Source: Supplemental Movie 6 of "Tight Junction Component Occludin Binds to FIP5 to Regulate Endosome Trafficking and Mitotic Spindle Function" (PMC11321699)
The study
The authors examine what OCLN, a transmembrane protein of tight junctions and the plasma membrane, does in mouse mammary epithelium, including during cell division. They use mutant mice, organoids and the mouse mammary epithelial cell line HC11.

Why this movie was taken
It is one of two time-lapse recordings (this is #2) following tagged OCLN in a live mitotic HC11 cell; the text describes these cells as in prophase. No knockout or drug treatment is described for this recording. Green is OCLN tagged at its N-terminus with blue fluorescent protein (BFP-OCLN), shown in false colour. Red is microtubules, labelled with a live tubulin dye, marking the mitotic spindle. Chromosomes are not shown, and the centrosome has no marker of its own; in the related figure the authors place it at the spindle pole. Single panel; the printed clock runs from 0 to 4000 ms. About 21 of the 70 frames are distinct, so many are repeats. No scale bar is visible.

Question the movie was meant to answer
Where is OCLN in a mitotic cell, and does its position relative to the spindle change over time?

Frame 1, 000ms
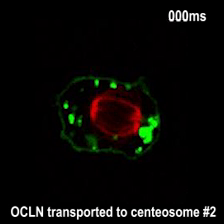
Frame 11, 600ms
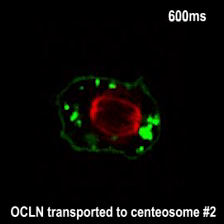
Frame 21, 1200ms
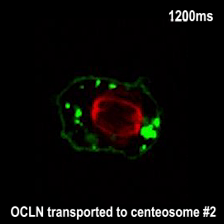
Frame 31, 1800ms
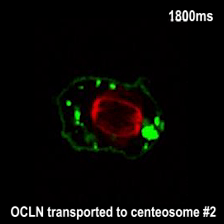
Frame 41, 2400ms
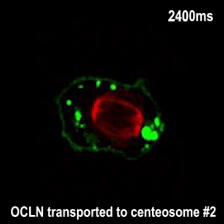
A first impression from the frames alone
Internal OCLN and the spindle share a net drift toward the OCLN-rich side, which could mimic approach at one pole and retreat at the other. Seen: from first to last frame, the largest body and the outermost punctum beyond the poorer pole, the spindle, the main cluster and its flank punctum all shift toward the OCLN-rich end. By eye the body moves most, the spindle least and the cluster in between. The cortex behind the poorer pole barely moves. The same direction is poleward on one side and cortexward on the other. Inference: part of the apparent transport may be cytoplasmic flow or a common pull along the axis, with a body-specific excess on top. The unequal distances and one lagging faint punctum argue against pure rigid drift.

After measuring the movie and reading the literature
Small spindle shift does not explain OCLN transport
In one dividing mouse mammary cell the spindle and some nearby OCLN bodies shift slightly together, but this small shift cannot account for the one large OCLN body that clearly nears a spindle pole, mostly before the spindle moves.

No tracer, dynein inhibition or z-stack exists here, so whether any motion is passive or motor-driven is untested. All counts are from one cell, with one sister cell for comparison.

The first reader saw OCLN bodies beyond the poorer pole, the spindle, the main cluster and its flank punctum all shift towards the OCLN-rich end, and suggested that this could pass for transport. The direction is right for all five named objects. Along the spindle axis the spindle moves +2.1 px, the large left body +7.4, the outermost punctum +1.2, the cluster +3.0 and the flank punctum +4.9, the left cortex -0.3. But the spindle moves even more sideways (+2.7 px), and 3 of 9 OCLN objects do not share the axial sign.

Is there one common drift? Punctum directions are compatible with random (p=0.25), and subtracting spindle motion increases the scatter. That test detects a shared 6 px shift 99% of the time but a 2 px shift only 19%. A small shared drift therefore stays possible; a large one does not.

The stronger evidence is timing. The large body comes about 9 px nearer the left pole by 800 ms, when the spindle has moved -0.2 px. The spindle then steps about 1 px with 5 of 9 OCLN objects, and the body goes slightly back. The body's net approach is 9.6-14.4 px wherever the pole is placed within 5 px. A track of the whole left group, immune to merging and splitting, still approaches by 8.7-12.2 px. By the reader's own criterion, drift shared with the spindle does not explain this approach. Local flow around the body remains untested.

The idea fits the smaller motions. The outermost punctum's 2 px approach nearly disappears when its pole moves with the spindle, and the cluster's 2 px retreat becomes about a 1 px approach, though pole placement makes both uncertain by about 2 px. The cell edge moves unevenly and no rigid motion fits it well; some puncta change brightness as if changing focus.

In S5 the spindle shifts (+2.5,+3.2) px. At mid-movie two of six puncta clearly follow, three go the other way, and the tracked body moves 6-9 px per step while the spindle moves 0.2-0.3. So in 2 of 2 cells one body outruns the spindle.

The paper reports migration to the centrosome and shows S5 stills; I found no drift analysis. Co-movement with organelle bursts is known from frog egg extract. This is a caution for 1-3 px motions, not a new phenomenon.

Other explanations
A. One flow or pull along the axis carries all internal OCLN. For: 6 of 9 objects positive; the p-test cannot exclude 2-3 px. Against: 3 of 9 not positive, spindle subtraction increases scatter, four of nine do not join the 1000-1400 ms step. About 0.1 as carrier of all; as a partial 1-3 px component about 0.5.
B. Stage drift or whole-cell translation. For: the spindle shifts the same image direction in both S5 and S6, and two S5 left puncta match it (cosines 0.98, 1.00). Against: left cortex +0.1,-1.2, bottom -2.2,-1.1, right +1.4,+4.5 px; rigid outline fit about (0.2,1.8) px leaves most mismatch (1.65 to 1.49). 1-2 px of it is not excluded. About 0.1 as main cause.
C. Focus change or cell roll. For: one punctum brightens (32 to over 100), one dims (110 to 61), one vanishes. Against: cannot alone bring the body 9 px nearer its pole by d4 with the spindle still and group intensity constant (0.97). Contributor, about 0.4.
D. Local flow around the left body that does not touch the spindle. For: neighbours of the body travel with it in the group centroid. Against: the outer punctum, about 14 px away, moves only +1.0 px axially by d4. Untested; about 0.15.
E. Mislabelled clock. For: S5 body moves 15.9 px in a printed 400 ms, roughly 9 um/s at an eye-read 0.23 um/px from Fig. 4D, high for dynein. Against: elongation inflates it; passages read give no interval for this assay. Cannot tell.

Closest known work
Nearest opened: PMC7759381 (passages), frog egg extract: asters, ER, organelles and F-actin co-move, with saltatory organelle motion on top. Same: common motion plus organelle bursts. Differs: huge cytoplasm, soluble tracer, flow actually shown. Left as new: only a small-scale example in OCLN bodies of a cultured mammalian cell, without proof of flow.
PMC6163544 (opened by passages): RAB5 endosomes cluster at poles in prophase and move both ways on spindle microtubules in U2OS. Same: pole-associated endosome motility. Differs: no shared spindle/cell drift in the passages read.
Not opened, abstracts only: PMC8896832 (bulk transport by cortical dynein, fly ovary), PMC11076292 (actin wave moves mitochondria in metaphase), PMC5071606 (spindle position tracking, C. elegans).

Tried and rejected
First outline fits stuck at zero because of the optimiser; redone with a synthetic check. Filled-mask cell centroids failed and are unused. Rays at 250-290 degrees hit the caption. The small left body and the lower-left haze merged with neighbours in the tracker; dropped and replaced by the merge-proof group centroid. S5 left and top cortex registration was unstable. Three S5 right-side puncta were lost late (brightness about 64), so only their d8 values are used. The random-direction test is underpowered for the drift size in question, so I no longer use it to reject a small shared drift.

